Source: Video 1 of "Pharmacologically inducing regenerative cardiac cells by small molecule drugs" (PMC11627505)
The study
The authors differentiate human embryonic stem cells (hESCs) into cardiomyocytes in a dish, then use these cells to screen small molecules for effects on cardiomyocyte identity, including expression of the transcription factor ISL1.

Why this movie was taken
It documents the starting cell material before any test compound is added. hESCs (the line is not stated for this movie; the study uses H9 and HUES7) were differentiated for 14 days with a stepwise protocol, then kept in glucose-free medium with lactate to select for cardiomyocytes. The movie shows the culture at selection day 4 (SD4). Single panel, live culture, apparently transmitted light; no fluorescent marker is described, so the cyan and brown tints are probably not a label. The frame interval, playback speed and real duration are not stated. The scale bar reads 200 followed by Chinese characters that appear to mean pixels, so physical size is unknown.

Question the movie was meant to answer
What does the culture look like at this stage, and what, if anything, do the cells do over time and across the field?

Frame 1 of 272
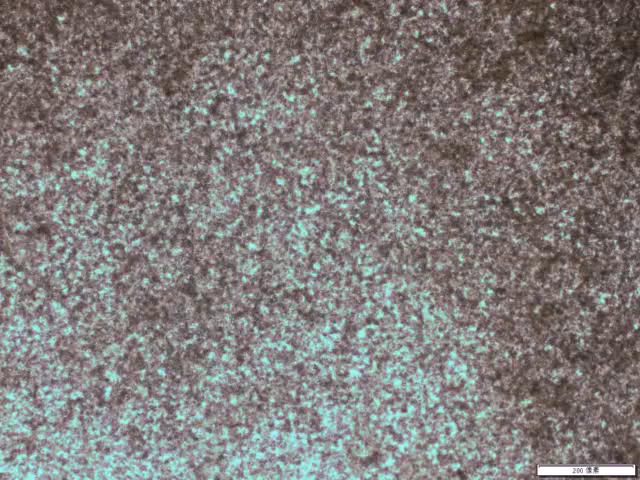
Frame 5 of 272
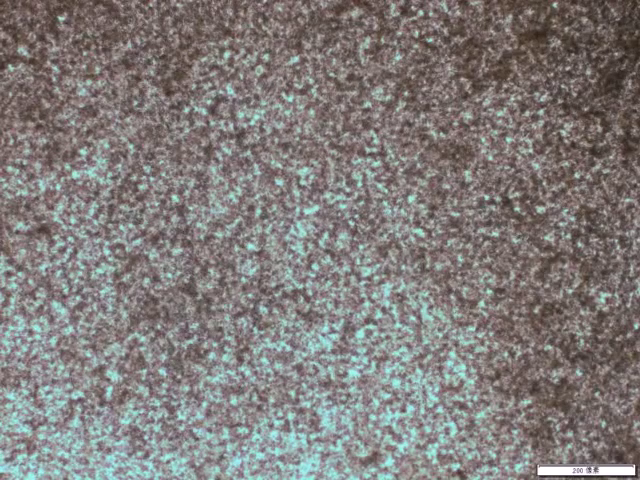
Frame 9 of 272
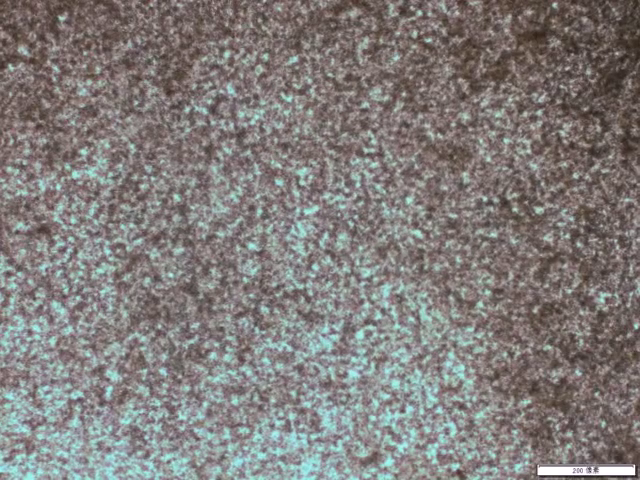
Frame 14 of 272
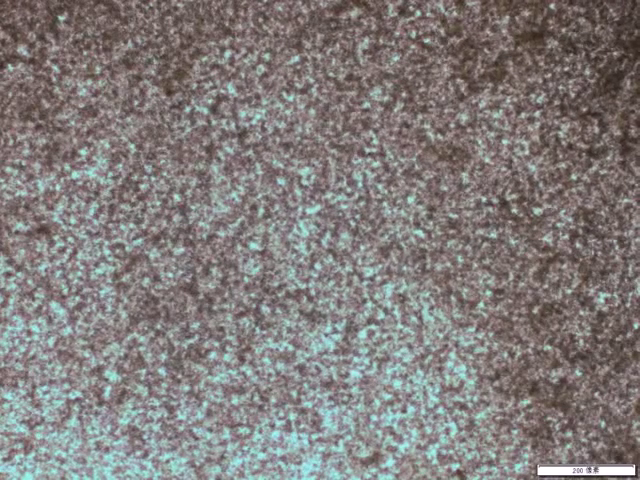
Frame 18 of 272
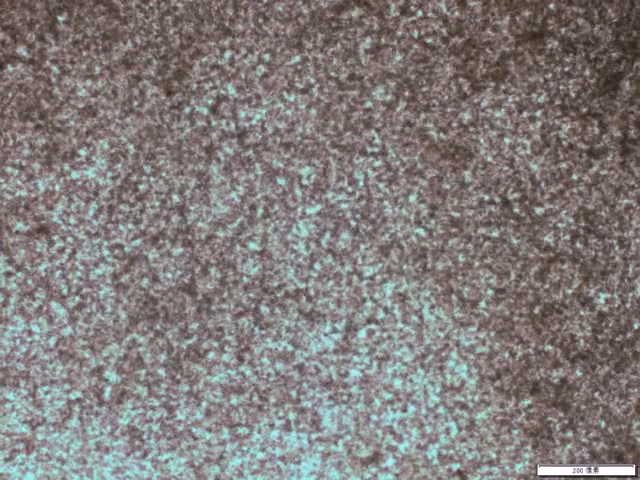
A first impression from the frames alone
A contraction wave takes almost a full beat interval to cross the field, so the sheet is never wholly at rest. The background describes only the starting cell material and does not mention travelling waves. In the frames, each front squeezes the paler side, then the centre, then the darker edge about 16 frames later. The interval is about 18 frames, so the next front enters as one leaves. Well-coupled cardiomyocyte layers are known to contract almost together across a small field, so such a long relative delay is unusual. Inferred causes are slow conduction through immature or poorly coupled cells, a fast source just outside the pale edge, or a re-entrant wave whose circuit lies out of view. If re-entry were the cause, the untreated starting culture would be in an arrhythmia-like state, which would matter as the baseline for a compound screen. No rotation centre or origin is visible, so the source is open.

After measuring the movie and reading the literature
Heart cell sheet contracts as an unbroken wave
In one movie of untreated human stem-cell-derived heart cells, each squeeze takes nearly a whole beat to cross the view in all 15 beats measured, so part of the sheet is always contracting; what drives the wave is untested.

What drives this wave could not be tested: that needs whole-well calcium or voltage imaging with a known clock, then a pacing stimulus. What can be counted is the wave itself, in one movie of one culture.

A band of shortening enters from the left and lower left, crosses the field and reaches the right side almost a whole beat later. In 15 of 15 measurable beats the mid-height lag over about 530 pixels is 11.1 to 11.6 source frames of a 12-frame beat, and the delay rises at every step across; all 26 rows give 9.1 to 13.0 frames. About one wavelength fits in the view. In all 15 beats at least 38% of the field is shortening at any sampled moment, so the field as a whole never rests, though single spots do slow almost to a stop at their turning points.

The file is badly timed. A third of its frames are repeats, and every 15th jumps ahead and then holds. These faults move the whole picture at once and cannot make one side lag the other. Refolding the movie on its own wave phase gives the same lag without the jump frames. Motion splits into two large patterns in quadrature, the mark of travel; a synthetic simultaneous beat gave one pattern and a synthetic wave two. Passive tugging in a synchronous sheet is therefore not the main cause.

Video 2, analysed in a similar way, shows flat rests between 7 of 7 beats. It is a different preparation in a smaller field, so it shows that rest can be seen, not that this culture is abnormal.

For the cause, no rest, an interval steady to 0.4% and nearly sinusoidal motion lean to re-entry, which in stem-cell heart rings looks like this. Against it, no rotation centre is in view, nothing starts, stops or resets, and gently curved fronts fit a focus off the left edge equally well. I put re-entry at 45% and a focus at 40%. The period of almost exactly 12 source frames also raises a looped clip; slow phase drift and changing images argue against it without settling it.

The paper calls the movie only contracted cardiomyocytes; the figures and supplements opened hold no beat or conduction data. The worry about the screening baseline is weak, because cells are dissociated and replated at this stage before compounds are added.

Re-entry and slow conduction in such layers are established. What is left is a clean new example without scale or frame rate.

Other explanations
1. Fast off-field focus in slowly conducting tissue: about 40%. For: curved diverging fronts fit; an hESC atrial sheet can be driven by one spontaneous site at 78 bpm. Against: very regular interval, no rest; neither is decisive.
2. Delay made by resampling or compression: under 2%. Needed test run: the delay survives removal of jump frames, and frame-timing faults shift the whole picture together.
3. Simultaneous contraction with passive stretch: about 2%. Needed test run: synthetic control gives one standing component. Passive pulling may still smooth local timing.
4. Looped or trimmed clip hiding rest: about 6%. For: the period is suspiciously close to 12 source frames, and phases cluster at 12 positions. Against: phase drifts 0.2 to 0.4 source frame over the movie, and early-late images differ more than interleaved halves, 3.26 against 0.45 grey levels; slow re-encoding drift could add to this, so the test is not decisive.
5. Electrical pacing: about 5%; no mention was found in the passages searched.

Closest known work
Nearest: PMC7070090 (opened): spontaneous, long-lasting re-entrant waves in hiPSC cardiomyocyte rings, no long rests, 2.4 to 3.3 Hz, about 2 cm/s. Same: continuous unstimulated waves without rest. Differs: purpose-made ring, calcium imaging, circuit visible. Left as new here: only that a flat, lactate-selected hESC culture shows a field-long contraction wave in a plain transmitted-light movie; re-entry itself is not shown here.
PMC5509676 (opened): hESC atrial sheets; single-site beating, 5.4 cm/s; rotors induced by pacing, 312 ms cycle, 3.0 cm/s, 0.96 cm/s near the core.
PMC4452796 (opened): re-entry in spontaneously active rat cardiomyocyte monolayers on glass; high-rate episodes also seen by phase-contrast video in 5% of glass samples and assumed re-entrant.
PMC7511828 (opened): label-free motion vectors in hiPSC sheets, 1.365 mm area; spontaneous contraction described as synchronous, paced contraction propagates.
PMC6004038 (opened): spontaneous microscopic re-entry in a slow HL1-6 line. PMC7210299 (opened): unstable wavefronts and possible re-entry in hiPSC layers replated after day 20. PMC9299844 (opened): contraction timing and duration vary across hiPSC monolayers on rigid surfaces.

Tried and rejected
Phase singularity search: none, and windings around the top-right patch are zero. A local ring in shortening time there coincides with low measured motion and a patch that looks stationary, so it is not read as a rotor core. Source location by circular fit: too degenerate. Physical speed: abandoned; the bar is in pixels and the texture spectrum gave no single cell pitch. Loop test: leans against a loop, not decisive. Video 2 lag map: noisy near the mask, and slow drift dominates its raw motion. Per-beat speed maxima: invalid (zero time step).

